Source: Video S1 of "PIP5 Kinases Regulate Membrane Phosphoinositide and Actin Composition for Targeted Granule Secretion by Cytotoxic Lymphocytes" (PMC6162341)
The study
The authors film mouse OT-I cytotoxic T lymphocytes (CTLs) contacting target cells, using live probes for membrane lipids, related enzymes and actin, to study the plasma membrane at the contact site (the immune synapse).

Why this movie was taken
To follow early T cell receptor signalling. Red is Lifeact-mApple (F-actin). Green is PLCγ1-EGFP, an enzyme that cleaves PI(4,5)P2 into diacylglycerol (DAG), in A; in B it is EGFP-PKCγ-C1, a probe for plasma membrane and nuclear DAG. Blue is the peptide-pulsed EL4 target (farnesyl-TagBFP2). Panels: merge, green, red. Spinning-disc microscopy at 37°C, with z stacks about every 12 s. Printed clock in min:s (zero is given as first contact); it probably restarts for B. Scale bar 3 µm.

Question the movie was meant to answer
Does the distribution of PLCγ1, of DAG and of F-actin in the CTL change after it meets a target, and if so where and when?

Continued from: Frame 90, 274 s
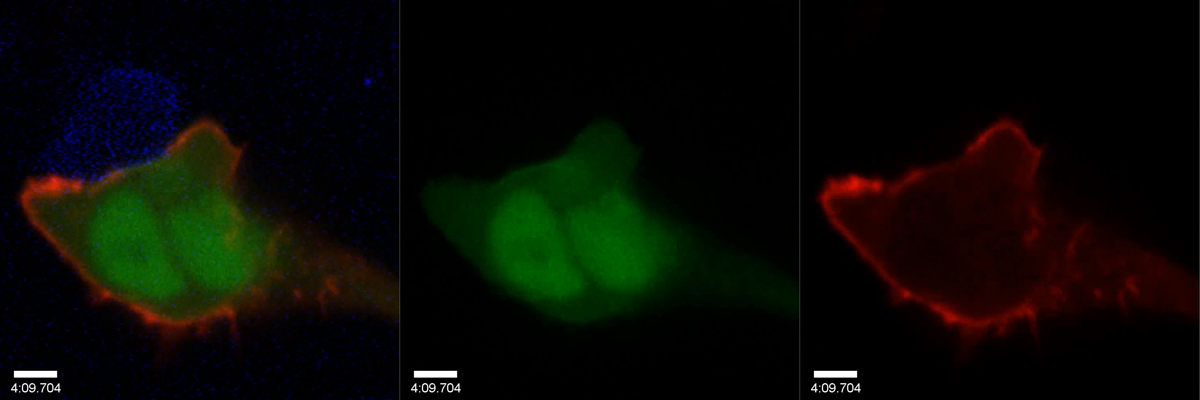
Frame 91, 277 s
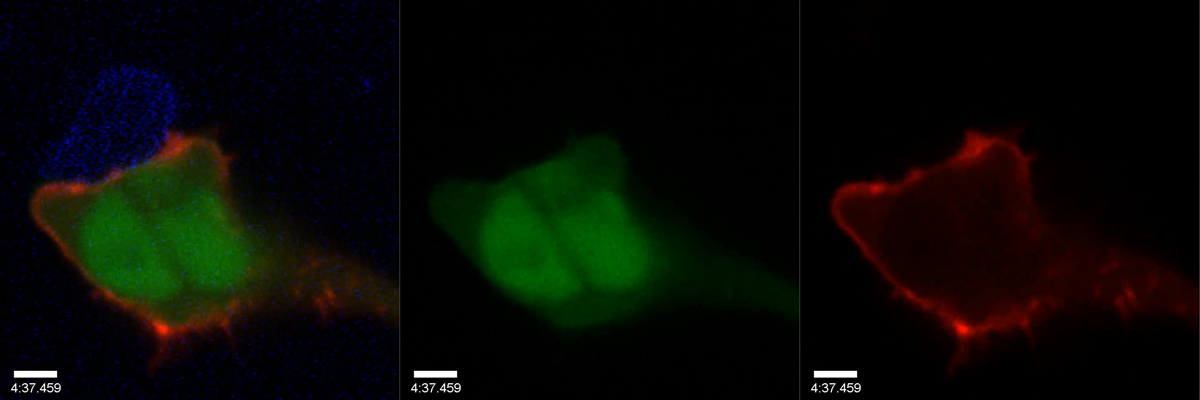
The CTL stays attached with its synaptic DAG signal switched off, while it shifts F-actin from one end of the contact to the other. PKCγ-C1 still forms no clear line against the target at 4:37, although the nucleus remains bright, so any remaining PLCγ1 activity is not building up detectable DAG. The diffuse patch in the nuclear cleft now lies directly behind the contact. It is brighter than the cytoplasm but dimmer than the nucleus and forms no membrane line, so it should not be read as renewed synaptic DAG.

Lifeact thins in the lamella, whose edge becomes smoother and rounder, but gathers into a dense patch with short spikes where the blunt bulge meets the target's flank. The relaxation I noted there was therefore temporary. Local Arp2/3-driven assembly could rebuild this grip, or a retracting bulge could be folding its cortex. Between the two ends, F-actin forms only a thin layer, so central recovery is partial at most and lags behind DAG loss.

Away from the synapse, F-actin concentrates at the base of a spike, probably a retraction fibre. The tail persists, and the target narrows slightly without clear signs of death.

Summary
A CTL that recognises peptide–MHC recruits PLCγ1, which makes DAG at the membrane, and remodels actin into a synapse. In part A, PLCγ1 is cytoplasmic at first contact (0:00), dotted along the target by 0:48 and a continuous central band by 3:12, brightest at 5:36. Lifeact beside it falls below the body cortex from 1:12 to about 4:00 and later fluctuates around it, staying strong in the gripping protrusions while they last; the CTL rounds up. The band fades between 7:12 and 9:12, returns from 10:00, peaks again at 12:00 and is nearly gone by 14:48.

In part B, a second CTL shows no DAG line at 0:00 or 0:28, while dense F-actin spreads its contact. PKCγ-C1 marks almost the whole contact by 0:56, when F-actin there is still several times denser than in the body cortex. F-actin clears from the centre by 1:23–1:51 as DAG peaks, but stays dense at both ends. The DAG line weakens by 2:19, collapses between 2:46 and 3:14 and is absent at 4:37, when the CTL is still attached, with its tail extended and only a thin central actin layer. Neither movie part shows killing.

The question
Yes: all three redistribute. PLCγ1 moves from cytoplasm to the contact within about 48 s and concentrates centrally by 1:36–3:12 (frames at 10–50 s). DAG rises only at the contact, between 0:28 and 0:56 (227–234 s). F-actin first builds up at the contact, then clears centrally after DAG has appeared, while remaining at the edges (227–244 s). PLCγ1 and DAG are later lost, at about 9:12 in A and 3:14–4:10 in B (127 and 274 s).

The movie answers where and when clearly for these two cells. It answers only partly how the events are linked: PLCγ1 and DAG were filmed in different cells, without antigen-free controls, and cause was not tested here. In other CTL experiments, a PLC inhibitor, or holding a PIP5K at the membrane, blocks central actin loss (PMC6470250), which supports the order seen in B.

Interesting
First, PLCγ1 returned to the same contact at 10:00 after a lull. Receptors may re-engage when a process grips the target again. I am fairly confident of the return, less of the cause; a calcium reporter plus a kinase or MHC block added during the lull would test it.

Second, the strong DAG line lasted about two to three minutes in B, while the PLCγ1 band in A lasted several. DAG kinases or PI(4,5)P2 depletion may limit DAG while PLCγ1 stays. Confidence is low, because the cells differ; image both probes in one CTL, with and without DAG kinase inhibition.

Third, the DAG line ended near the inner edge of the actin-rich lamella (1:51), though it extended, weakening, into the opposite tip. In other T cells, DAG kinase α overlaps the actin ring around the central DAG (PMC5126041), so it may set this border; alternatively, cortical actin limits DAG spread, or PLCγ1 acts only where actin is thin. Confidence is moderate for the pattern, low for the mechanism; DAG kinase α inhibition, and photobleaching recovery across that edge with acute Arp2/3 inhibition, could separate these.

